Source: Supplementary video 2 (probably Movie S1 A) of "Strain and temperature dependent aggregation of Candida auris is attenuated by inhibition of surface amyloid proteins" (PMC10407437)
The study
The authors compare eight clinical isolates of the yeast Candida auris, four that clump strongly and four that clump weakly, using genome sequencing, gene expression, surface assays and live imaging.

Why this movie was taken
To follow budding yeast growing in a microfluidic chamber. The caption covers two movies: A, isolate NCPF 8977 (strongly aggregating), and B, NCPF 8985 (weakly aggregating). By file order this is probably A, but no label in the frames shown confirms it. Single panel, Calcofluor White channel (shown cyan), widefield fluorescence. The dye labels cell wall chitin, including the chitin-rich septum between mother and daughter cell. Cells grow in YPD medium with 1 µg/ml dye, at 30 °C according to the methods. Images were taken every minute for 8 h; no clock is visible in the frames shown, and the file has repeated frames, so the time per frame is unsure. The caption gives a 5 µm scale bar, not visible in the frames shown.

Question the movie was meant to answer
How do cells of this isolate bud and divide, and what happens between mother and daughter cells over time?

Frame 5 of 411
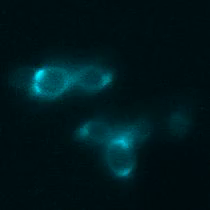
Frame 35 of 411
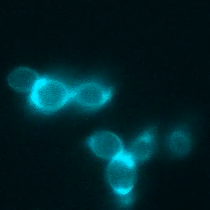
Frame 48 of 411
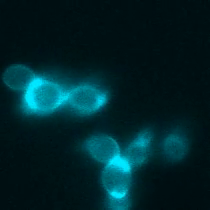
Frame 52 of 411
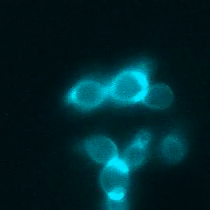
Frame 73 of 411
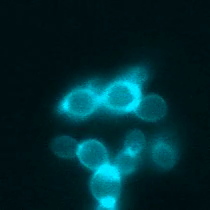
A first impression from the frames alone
Two daughter junctions on one mother have opposite fates, and the one that holds has outlived the one that opened. Seen: the inner daughter is already beside the upper mother at frame 5 and parts from her around frames 212-217. The outer daughter is visible as haze beside the same chitin cap from about frame 52 and is still joined at frame 409. The retained junction has therefore lasted at least about 357 file frames. The opened one lasted at least about 212, plus an unknown time before the movie. Inference: a fixed delay after division would not easily give this difference between two necks on one mother. Release may depend on local septum state, local load, or the daughter's own enzyme output. The outer daughter's junction also lies at the densest part of the cap. This within-mother variation is a more specific claim than 'separation is slow'.

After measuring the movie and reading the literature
One mother: one daughter leaves, another stays
In one Candida auris cluster, one daughter was pulled off her mother while a later-born sister stayed in contact to the end; the movie cannot show that the surviving junction is the older one, nor why the other one opened.

Two things this claim needs cannot be tested here: whether touching cells are still joined, and how old the inner daughter's junction was when filming began. 'The one that holds has outlived the one that opened' is therefore not shown.

What is seen concerns one mother. Her inner daughter is beside her from the first lit frame and stays through a half-turn of the upper trio at frames 51-52. Their centres stay 31-34 px apart until frame 204, then separate steadily to about 50 px by 230, mostly because the mother moves away. The outer daughter remains beside the mother to the end with no step in hand-read distance; automatic tracking of her failed. A third neighbour also leaves near 251-268. So two of three contacts opened.

The ages need correcting. Each image is repeated four to five times, leaving about 97 steps, probably five minutes each. At frame 52 the outer daughter was just a bud, as the DIC panels of Fig. 4 from this same field show; her neck chitin rises only from about 124. Her divided contact is about 67 steps old at the end. The inner one ended near step 50, with at least about 39 steps inferred after division plus unknown earlier time. I put 0.65 on the retained contact being the longer at last sighting.

Local mechanics in a crowded chamber is the best account, at about even odds, but no force, septum or enzyme was measured. One detail looked promising: a ring at the inner daughter's mother-facing end from about 192, three to four steps before she starts to part, and a dim cell growing from it into the gap. The outer daughter's visible buds face away. However, the third neighbour carried a bud on its mother-side shoulder for about 38 steps before leaving, and in the second movie a daughter with a mother-facing bud only tilted and stayed in contact. The timing fits one of two openings here and none of one there, so the wedge idea stands at 0.15.

The second movie gives no clean repeat (0 of 1). The paper states that daughters separate and stay close, and Fig. 4 pictures the outcome without timing it. Failed daughter release in C. auris is known, and strain breaking some links in yeast clusters has been modelled. What remains new is one timed comparison of sister contacts: an ordinary expectation, seen once.

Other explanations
R1. Age or birth order only. For: both contacts that opened (S, D1) existed before D2. Against: D2 lasted about 67 steps after its chitin rise, D1 39-50 steps in view. D1 would need to have divided about 17 or more steps before frame 5 to match, plausible for cells loaded from an overnight culture. Not excluded, 0.35.

R2. D2 already separated and merely stuck or trapped, as the paper says daughters remain close. For: no membrane marker; crowding. Against: stable geometry and bright neck cone. Not excluded, 0.4; compatible with the others.

R3. First reader's intrinsic difference in septal chitin or daughter enzyme. For: D2's neck lies at the brightest part of the cap. Against: saturated overlapping signal; enzyme not imaged. Untestable here, 0.15.

R4. Sudden flow or stage disturbance. For: one-interval rearrangements at 51->52 here and 302->306 in mmc3. Against: D1 survived the first and parted over several steps. 0.1.

R5. D1 was not M's daughter. Against: constant distance, tumbles with M, and a bright scar-like patch remains on M where D1 sat. 0.1.

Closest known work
NEAREST: PMC10407437 (source, opened): same field; says daughters separate and remain close. What is left as new is only the per-junction timing of two sisters on one mother, n = 1.

PMC4990711, Borman 2016 (opened): some isolates fail to release daughters. Same: retention after budding. Differs: whole-isolate, static.

PMC10035925, Bing 2023 (opened): division-defect versus adhesion aggregates. Same: joined-or-stuck question. Differs: no single-junction timing in passages read.

PMC8664941 (opened): ACE2/TAO3 loss lowers CTS1 and leaves cells joined. Differs: mutants.

PMC6181423 (opened): Amn1 clumping in S. cerevisiae with undegraded septa. Differs: genetic, population level.

PMC4168977 (opened): snowflake-yeast links broken by physical strain, modelled as likelier for bigger branches. Same: load breaks some links. Differs: model of permanently attached cells.

PMC4309424 (opened): clusters reproduce by severing one connection.

One search on C. auris bud site and separation showed no paper on re-budding opening a junction; abstract openings only.

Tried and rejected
- First draft's statement that M-D1 distance does not change until 213->217: corrected by re-measurement; the rise starts at 204-209.
- First draft's wedge claim across both movies: narrowed, because S and the mmc3 daughter count against it.
- Automatic D2 tracking and circle fits: unreliable.
- 51->52 as a splice to another field: rejected, the lower cluster is continuous and the trio keeps its order.
- File frames as minutes: rejected, images repeat.
- Relating release to cap chitin: rejected, saturated.

